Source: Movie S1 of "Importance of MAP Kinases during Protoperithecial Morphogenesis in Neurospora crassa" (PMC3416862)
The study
The authors compare gene-deletion mutants of the nine MAP kinases in the three conserved cascades (pheromone response, cell wall integrity and osmoregulatory), looking at female fruitbody formation and at vegetative hyphal fusion, in which hyphae of the same colony may join to one another.

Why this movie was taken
It is part of the vegetative characterisation of the osmoregulatory (OS) pathway mutants. It shows living hyphae of a mature colony of the deletion strain Δos-5 (FGSC18203), which lacks the MAP kinase kinase OS-5. Single panel, grey-scale, consistent with the differential interference contrast (DIC) microscopy described in the paper; no fluorescent marker is visible, so contrast comes from cell outlines, cross-walls (septa) and granular cell contents. Frame interval, total duration and scale are not stated, and no clock or scale bar is visible in the supplied frames. The strain was assigned from the caption and file order; the frames carry no label.

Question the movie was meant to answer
In a mature colony of this mutant, do hyphae fuse with one another or not, and what does the movement, if any, of their contents indicate about this?

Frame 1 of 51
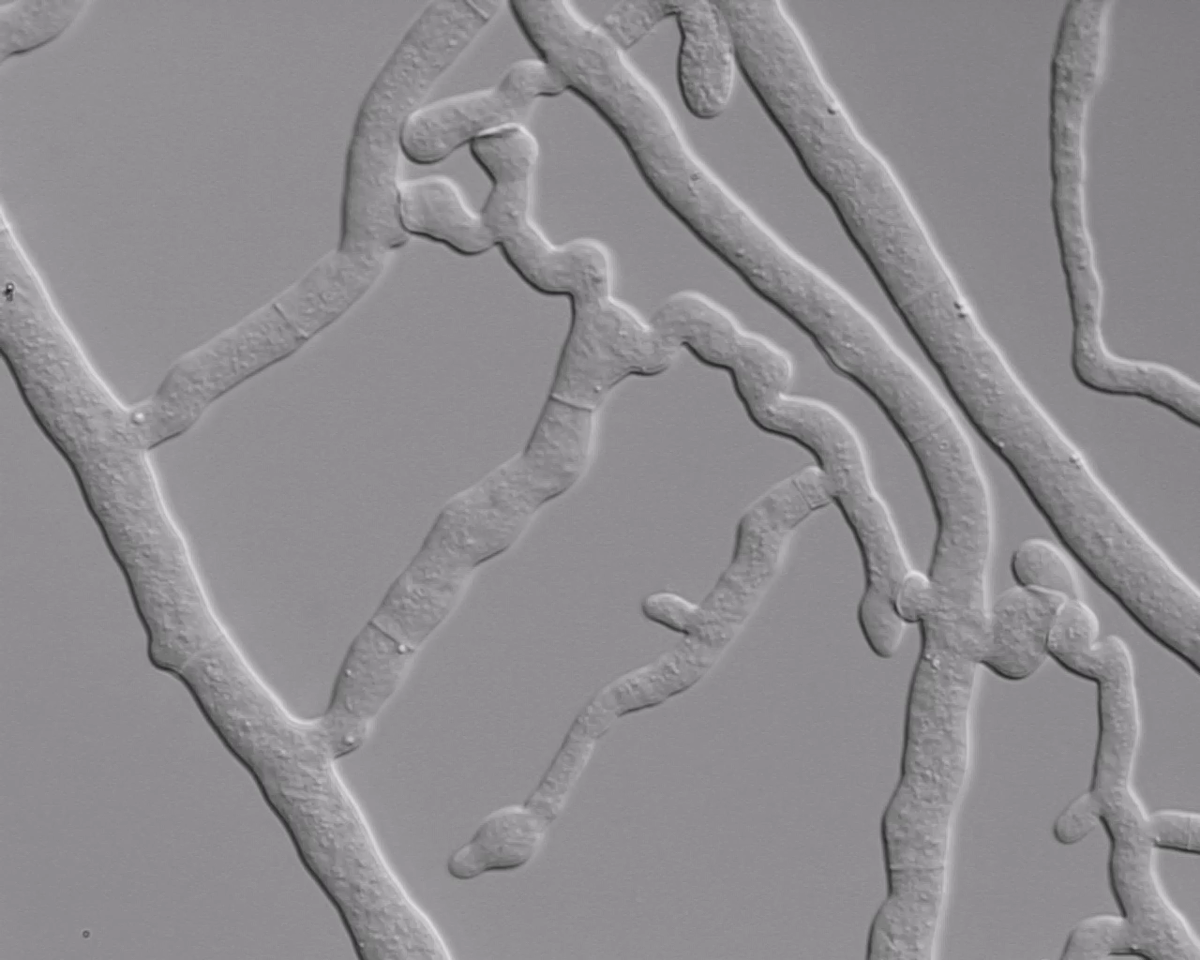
A mature Neurospora colony is a network of tubular, multinucleate hyphae divided by septa. Septal pores normally let cytoplasm and organelles pass, so compartments share contents under turgor-driven bulk flow and motor transport. In wild type, short branches in the colony interior home toward one another, attach, dissolve the walls between them and merge their cytoplasm, adding cross-links to the network. MAK-2 and MAK-1 signalling is needed for this. Here the missing part is OS-5, the kinase that relays the osmotic signal from OS-4 to the MAP kinase OS-2, so the movie asks whether fusion can proceed without that relay.

The mutant has built wide trunk hyphae with narrower side branches, and fine septa cross both. Granular contents fill the hyphae, with no obvious emptied compartments, so they look intact. Several branches are contorted and lobed, and some reach other hyphae: one winding branch ends beside a rounded knob against a central trunk, and another lies close to a neighbouring hypha near a branch point. Such shapes suggest fusion attempts, but could also reflect irregular growth or chance contact. A single frame cannot show whether the walls have opened; granules passing through a junction would be the strongest evidence of continuity.

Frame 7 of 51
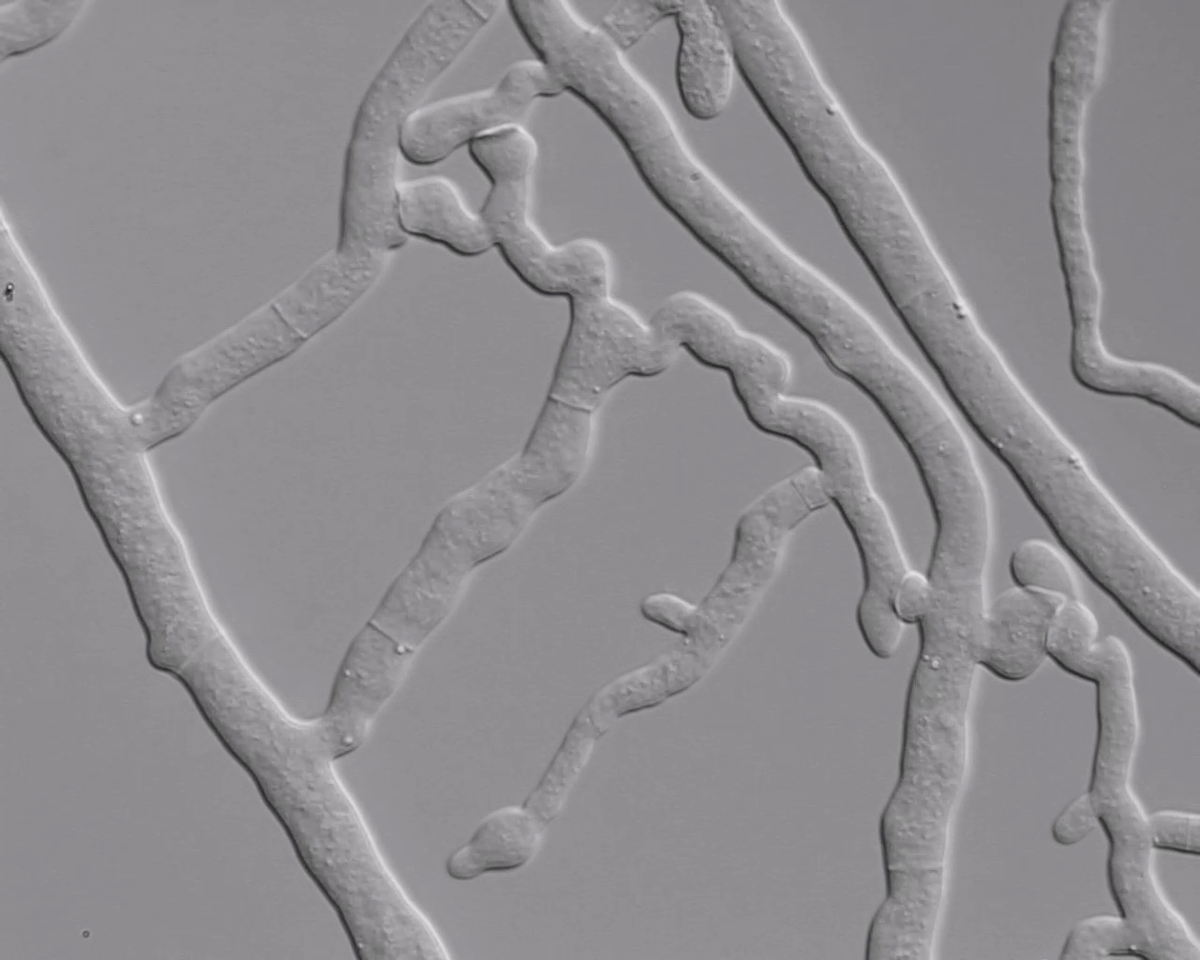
The mutant's cytoplasm is streaming through part of the network, while the walls, branch tips and septa hold their form. In most trunks and bridges the fine granules are wholly replaced from one frame to the next. Those that can be matched drift one way: in the right-hand trunk toward the end beside the blunt branch, and in the central trunk up toward the knob from below. A shared direction along a hypha fits pressure-driven bulk flow, with motor transport probably adding local shuffling. Some larger granules stay put beside a septum and at the side-branch bases, probably lodged outside the main stream.

The central trunk changes behaviour at the knob. Above it the granule pattern partly survives between frames, so the cytoplasm is slow; from the knob downward it is replaced every frame. The winding branch is fast as far as the knob, but its short blind tip beyond is slow. Cytoplasm therefore probably passes between the winding branch and the trunk at the knob, through a fusion made before filming. The knob keeps its sharp outline, which may be wall around a pore. No single granule is followed across.

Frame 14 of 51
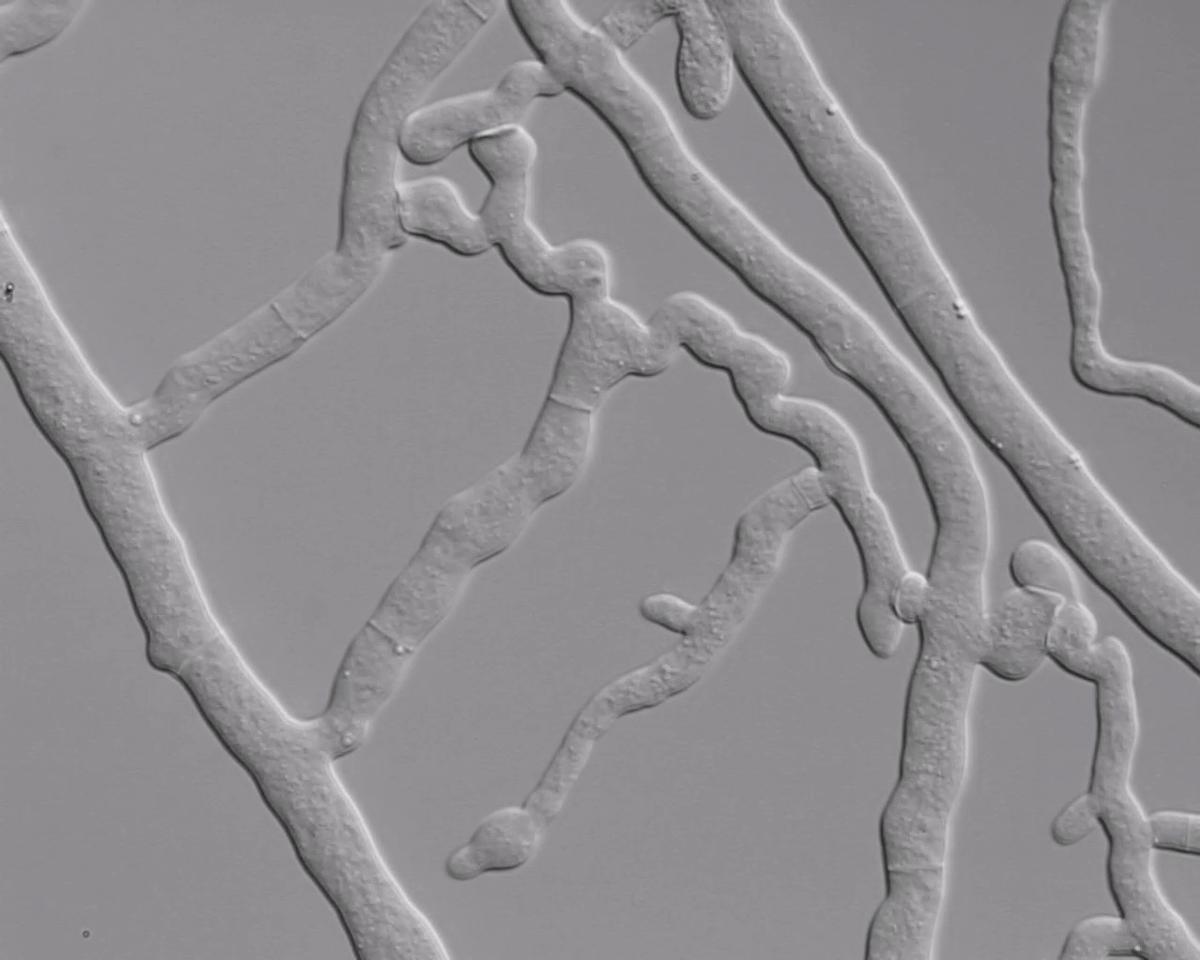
The mutant sends moving cytoplasm along a second route, the bridge from the lower cross-branch to the upper-left hypha, while the network itself stays fixed. The bridge's granules are replaced at every frame right up to the lobe that touches that hypha. The hypha is fast on the side of this contact leading to the upper cross-branch, but slower just beyond it, although no septum is visible there. The bridge's own blind arm, which rests against the neighbouring branch, is also slow. Local motor stirring would hardly switch at a contact; cytoplasm entering or leaving through a fusion pore would. A line persists across part of the contact, so the pore is probably narrower than the area where the walls touch.

The trunks keep their drift: in the left-hand trunk, matched granules move from the lower cross-branch toward the upper one. Large granules beside the right-hand trunk's septum and at the side-branch bases barely move, which supports their being lodged outside the stream. No tip grows, and no contact opens or closes. The knob and the lobes beside the swollen lobe keep their outlines.

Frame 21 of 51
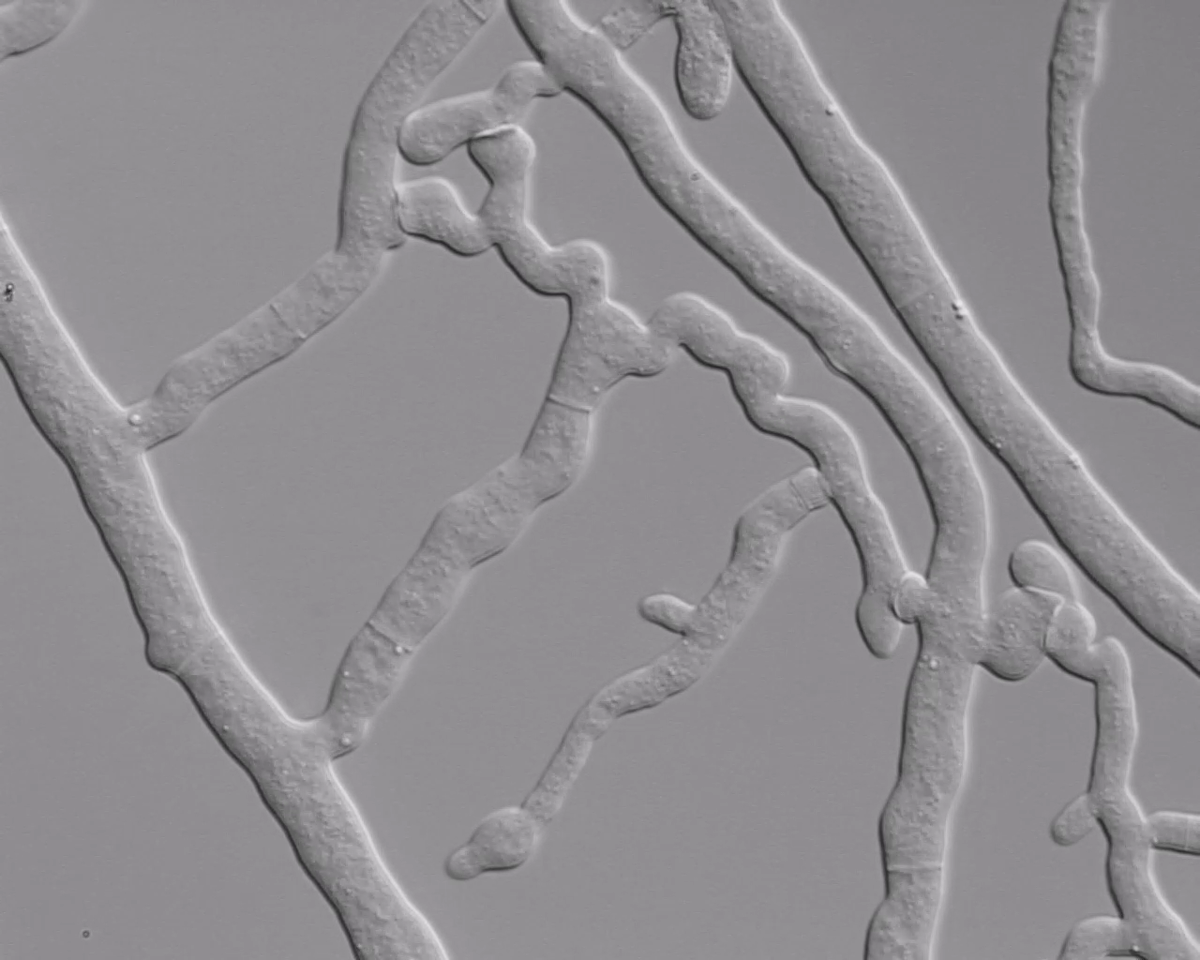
The mutant keeps a steady, directed stream in its right-hand trunk, with no new fusion event. On both sides of this trunk's septum, matched granules drift the same way, toward the end beside the blunt branch, by roughly a tenth or more of the hypha's width per frame; faster ones cannot be matched. The same direction in both compartments is best explained by flow through an open septal pore. In wild-type Neurospora, septal pores are kept clear of Woronin bodies, which allows very fast streaming (PMC2694278). Large granules at the septum and branch bases hold their places.

The contorted bridges matter most, because sustained flow through them needs an outlet at the far end. Their granules are replaced each frame, though too fast to give a direction, while the bridges' blind arms and the central trunk above the knob change slowly. That contrast makes through-flow more likely than local stirring. Lines still mark the contact with the upper-left hypha and the knob, so some wall remains there, but not enough to stop exchange. The swollen lobe looks continuous with the trunk and shares its rapid turnover.

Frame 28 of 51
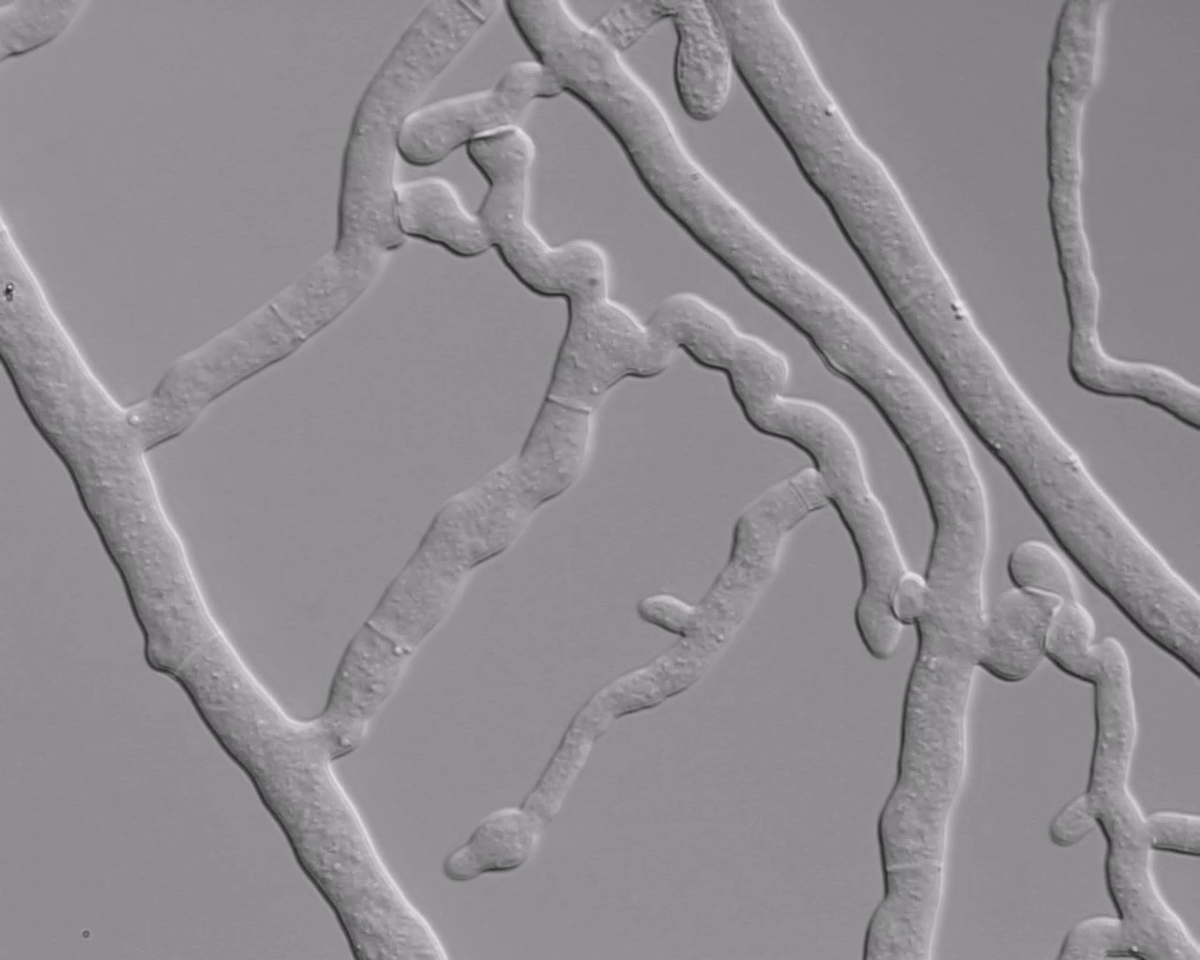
The mutant keeps cytoplasm moving along its connected routes without remodelling the network. Fine granules in the trunks and winding bridges are replaced between frames, while walls, septa and branch tips hold their form. The large granules at the bases of both cross-branches from the left-hand trunk stay in their corners throughout, so lodging there is durable even beside fast flow.

The side branch meeting the winding hypha shows what a dead end looks like. It has two closely spaced septa at the junction and ends blindly. Its granules partly keep their pattern from frame to frame, whereas those in the winding hypha just across the septa do not. Plugged pores would explain this, but so would open pores leading into a branch with no outlet.

The knob and adjoining lobes keep their boundaries. Turnover through the knob, the trunk beside it and the swollen lobe nevertheless stays far faster than in the central trunk above. This supports cytoplasmic exchange through an existing fusion, although no single granule is followed across it.

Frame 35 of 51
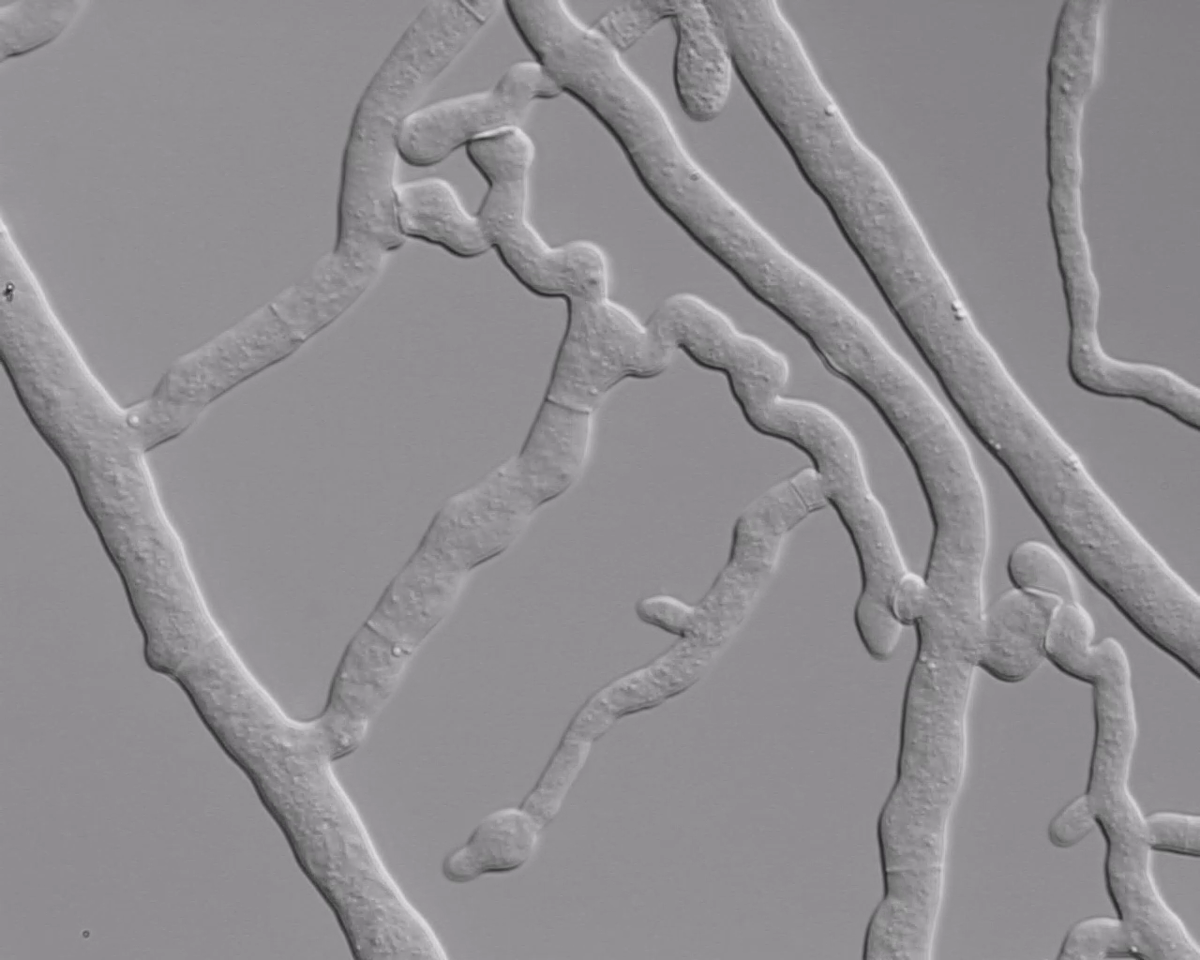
The mutant's cytoplasm stays mobile while its network stays fixed, and the contrast between fast and slow regions shows where it can flow through. The right-hand trunk keeps its one-way drift. The blunt side branch between the upper ends of the central and right-hand trunks changes its coarse granules only gradually, and so does the central trunk above the knob. Granules therefore shuffle slowly even where there is little through-flow, so movement alone cannot prove fusion. Complete replacement in every frame, stopping at a contact or a blind arm, is stronger evidence.

That pattern holds at both winding bridges: the central trunk is fast from the knob downward, and the upper-left hypha is fast only on one side of the bridge's contact.

The septa in both trunks look much the same throughout, and the paired granules beside the right-hand one hold their place. Contents also change rapidly within the swollen lobe and right up to the far side of the sharp line bordering it. An outlet at that contact would explain this, although the line persists and no granule is followed across.

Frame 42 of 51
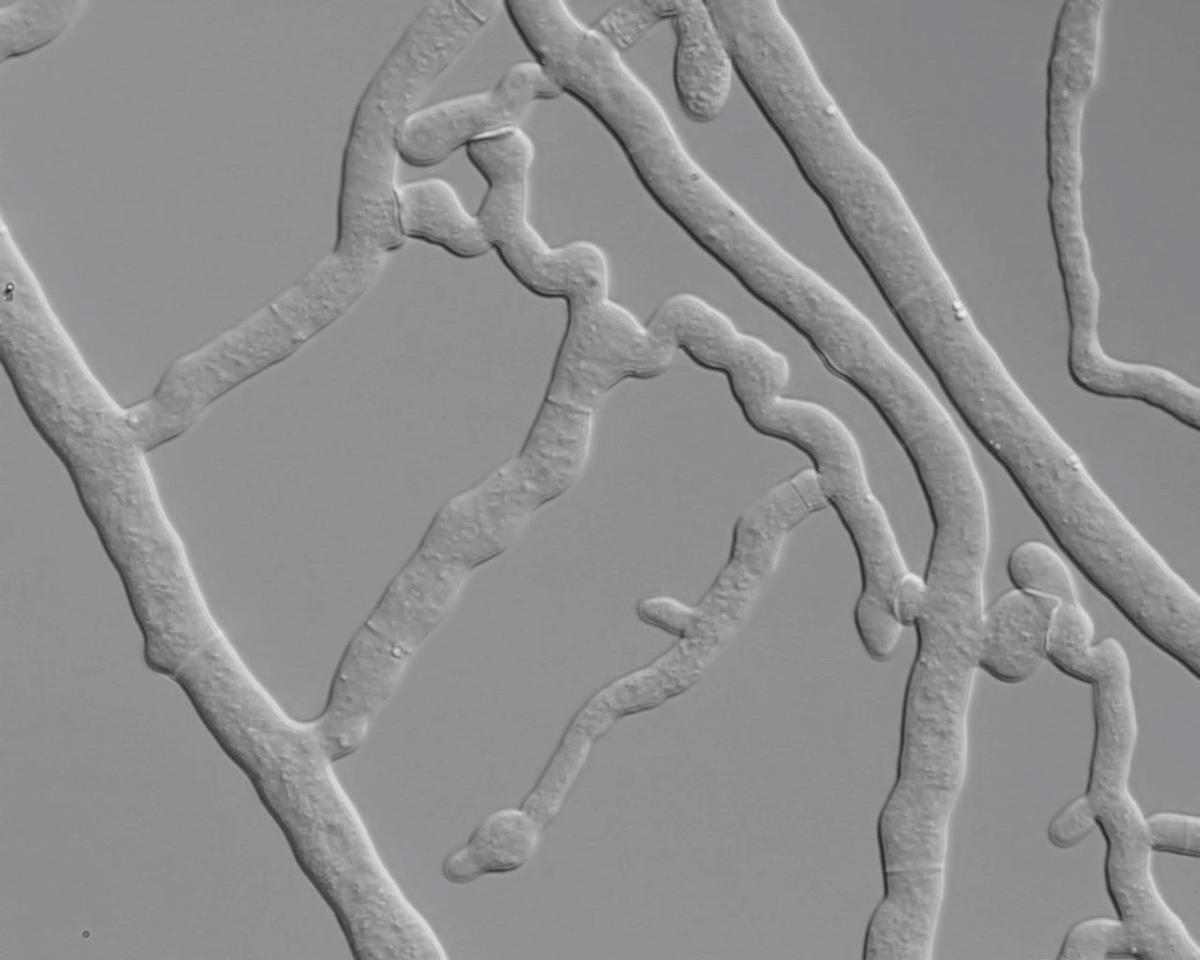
The mutant keeps both of the left-hand trunk's linked compartments active: fine granules take up a new arrangement in each frame on either side of the cross-wall beside the small lateral bulge. Below the lower cross-branch, those that can be matched mostly drift up the trunk toward it. The septum stays thin, with no lasting pile-up of granules against it. This fits an open pore better than a plugged one, although no granule is followed through. The bulge does not extend, so it is probably an arrested branch initial.

Fine granules in the two cross-branches are also replaced each frame, too fast to give a consistent direction, while larger ones beside the lower branch's septum and at both branch bases hold position.

No contact between the winding branches, knob or lobes changes shape. The upper-left hypha still switches from fast to slow at its contact with the bridge, and the central trunk at the knob. Flow through existing fusions remains the best explanation, so fusion itself probably does not require OS-5.

